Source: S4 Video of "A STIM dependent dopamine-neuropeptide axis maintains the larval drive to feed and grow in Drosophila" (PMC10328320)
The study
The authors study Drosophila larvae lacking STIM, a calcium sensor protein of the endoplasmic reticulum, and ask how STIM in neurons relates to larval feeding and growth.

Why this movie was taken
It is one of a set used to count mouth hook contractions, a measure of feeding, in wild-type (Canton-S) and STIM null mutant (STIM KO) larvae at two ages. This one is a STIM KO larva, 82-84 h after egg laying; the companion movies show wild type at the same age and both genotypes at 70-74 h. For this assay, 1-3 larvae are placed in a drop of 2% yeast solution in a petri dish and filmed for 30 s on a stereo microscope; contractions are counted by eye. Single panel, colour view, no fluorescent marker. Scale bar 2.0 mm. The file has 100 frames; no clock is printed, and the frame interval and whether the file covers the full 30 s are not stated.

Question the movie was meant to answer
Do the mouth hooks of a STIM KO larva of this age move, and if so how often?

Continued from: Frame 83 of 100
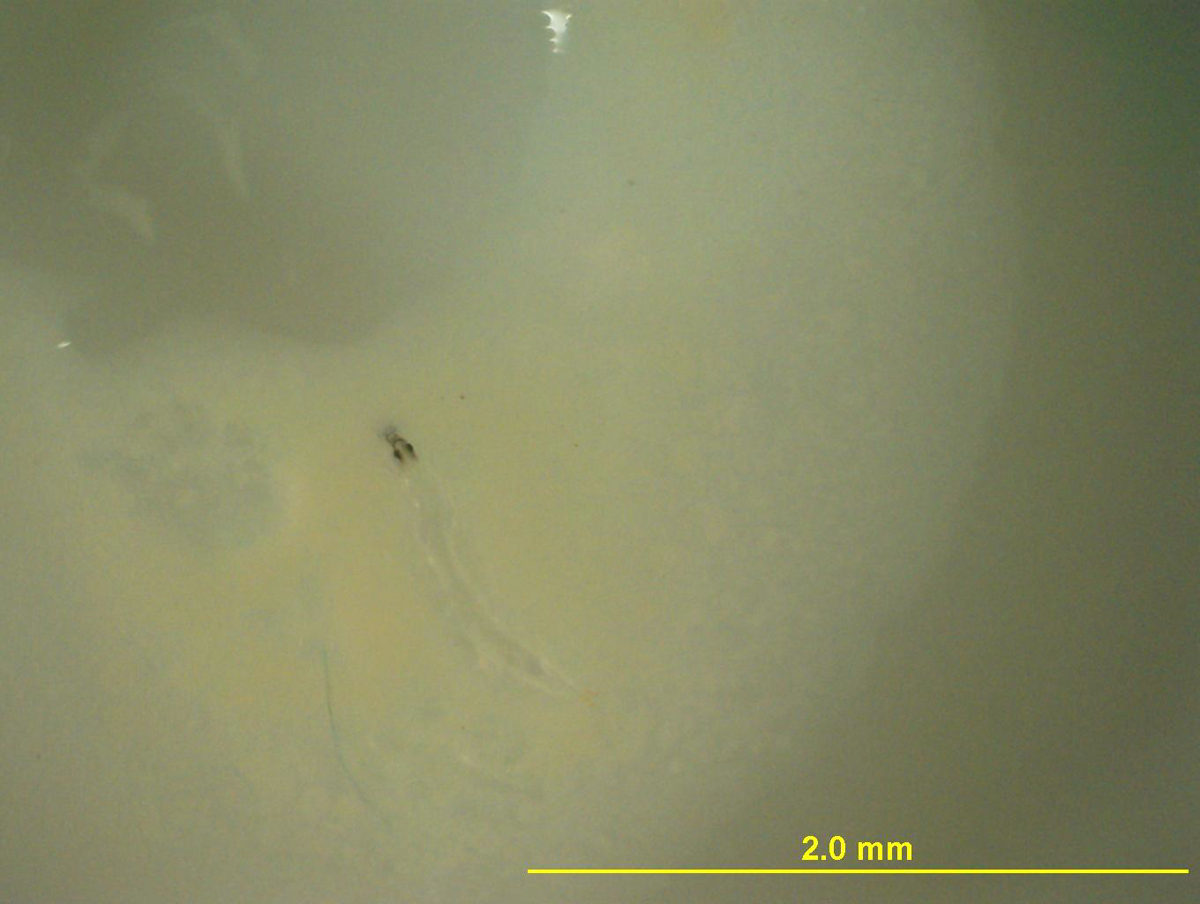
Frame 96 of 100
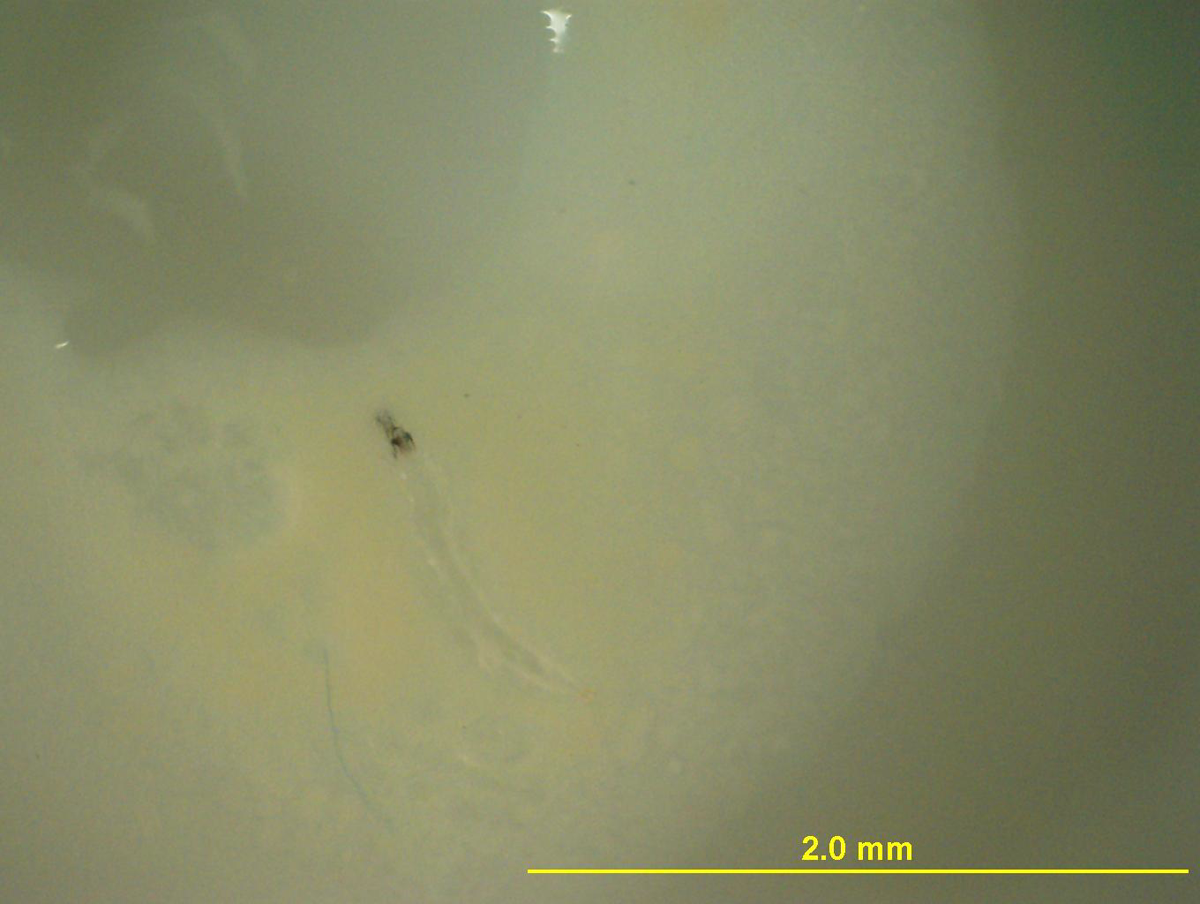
The STIM KO larva keeps slowly stretching forward, and the front of its head skeleton now advances more than the rear, but no retraction follows that would complete a feeding stroke. The front tip moves roughly 0.05 mm, while the rear arms move about 0.03 mm and the tail shifts by only about 0.01 mm. Body-wall muscles are therefore probably still extending the front segments. The skeleton's extra lengthening could be slow hook protraction, but the rear arms also change from an open fork to a more compact shape with a darker centre, so pitch or roll of the head probably contributes.

Across the movie so far, this larva bends, recovers and extends its head without a clear cycle of mouth-hook contraction in any run of consecutive frames. In the companion movie, a younger STIM KO larva folds its head skeleton about once every ten frames, so strokes of that kind would have been seen here. This fits a feeding rhythm that is absent or very weak while slower posture control persists, and it means that losing STIM does not by itself abolish the strokes at every age.

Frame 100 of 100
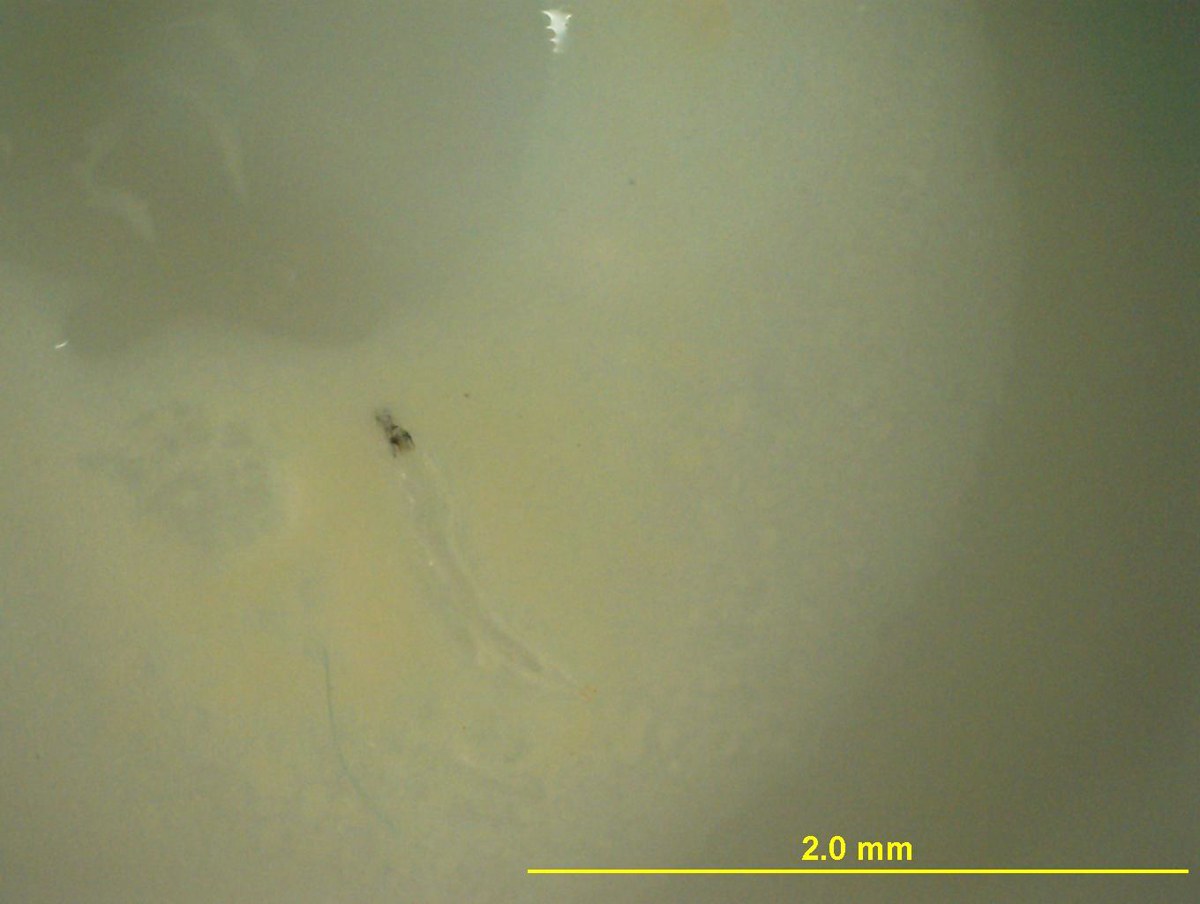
The STIM KO larva is almost still as the movie ends, and its mouth hooks make no feeding stroke. The front tip and rear arms of the head skeleton stay within about 0.01 mm of their previous places, and the trunk and tail hold their curve. The paler tissue between the rear arms changes only slightly, which fits a trace of head roll better than pharyngeal pumping. The preceding forward stretch has therefore paused without a retraction, so the possible slow hook protraction I raised still does not qualify as a contraction.

This stretch is too short to be a test alone: the younger wild-type companion larva completes a stroke only about every five to eight frames. Across the movie, however, I find slow uncurling, head bending and stretching but no countable hook cycle. The larva's feeding motor output is thus probably absent or very weak here, although the cause could lie in neurons, muscle or general poor condition.

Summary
A fly larva feeds when subesophageal motor circuits drive head muscles that rhythmically swing the mouth hooks and push and tilt the head skeleton, while pharyngeal muscles pump food inward (PMC4529123). Losing STIM should impair store-operated calcium entry, which could affect neurons, muscle or other tissues.

This STIM KO larva made slow head and body movements but no recognizable feeding cycle. Elapsed times are unknown, so I use frame numbers. From frames 1 to 12 the head extended and reoriented, and until about frame 46 it bent strongly toward the outer side of the body's curve. It then swung back, was nearly aligned with the front trunk by frame 70, crept forward through frame 96 and was almost still by frame 100. Throughout, the C-shaped trunk uncurled: the head-to-tail distance rose from about 0.70 to 0.96 mm while the length along the body changed little. The tail slid back by at most about 0.06 mm, mainly between frames 18 and 50. A speck beside the head drifted away from the head's overall course, so flow does not explain the main movement; body-wall muscles probably bent and straightened the animal. Posture control therefore persisted while feeding strokes were absent or very weak.

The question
The head skeleton moved, but my count is zero clear mouth-hook contractions in 100 consecutive frames. Three slow, shallow shortenings, lowest near frames 24, 35 and 49, accompanied head turning and could at most be feeble, incomplete strokes. From frame 83 on, the hook region is clear, lengthens slightly and does not retract.

The companion movies show that real strokes would be visible at this sampling. A younger wild-type larva shortens its head skeleton about 13-19 times in 100 frames, and a younger STIM KO larva about 10-11 times, roughly halving the visible length each time. A wild-type larva of the same age also cycles repeatedly. Frame-to-frame head movement here is several times smaller than in any of them.

The movie therefore answers the question for this larva: its feeding strokes are absent or too weak to recognize in this file. Without a known duration I cannot give a rate per second, and with one or two animals per condition, attributing the result to STIM needs more larvae.

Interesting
First, slow bending and uncurling persisted without feeding strokes, whereas the younger STIM KO larva in the companion movie does stroke. The feeding rhythm may therefore fail with age or starvation rather than being missing from the start, and feeding circuits may be more sensitive than the thoracic circuits that turn the body (PMC4446794). Confidence is high that no clear stroke occurs, and low for the cause, because these are different individuals and this one may be dying or paused before a moult. Following the same larvae from 70 to 84 h, recordings from feeding motor nerves, and STIM restored separately in neurons or muscle would test this.

Second, the whole animal, from head tip to tail spiracles, is only about 1 mm long, against about 3.5 mm for wild type of the same age, and no longer than the younger STIM KO larva at about 1.2 mm. Growth has probably stalled. In earlier work most STIM null larvae were still second instars at 80-86 h, when most heterozygotes were third instars (PMC5345722). Small or delayed larvae may feed differently, so size alone could contribute. Confidence is high for the size and low for its cause. Hook tooth pattern would reveal the instar, and size-matched younger wild types would separate size from genotype.

Third, the trunk is nearly transparent with only a faint darker band inside, perhaps gut, and no obvious food mass. The gut may be empty or the fat body depleted, but the younger wild-type larva looks similarly clear in this medium, so confidence is low. Dyed yeast and lipid staining would test this.

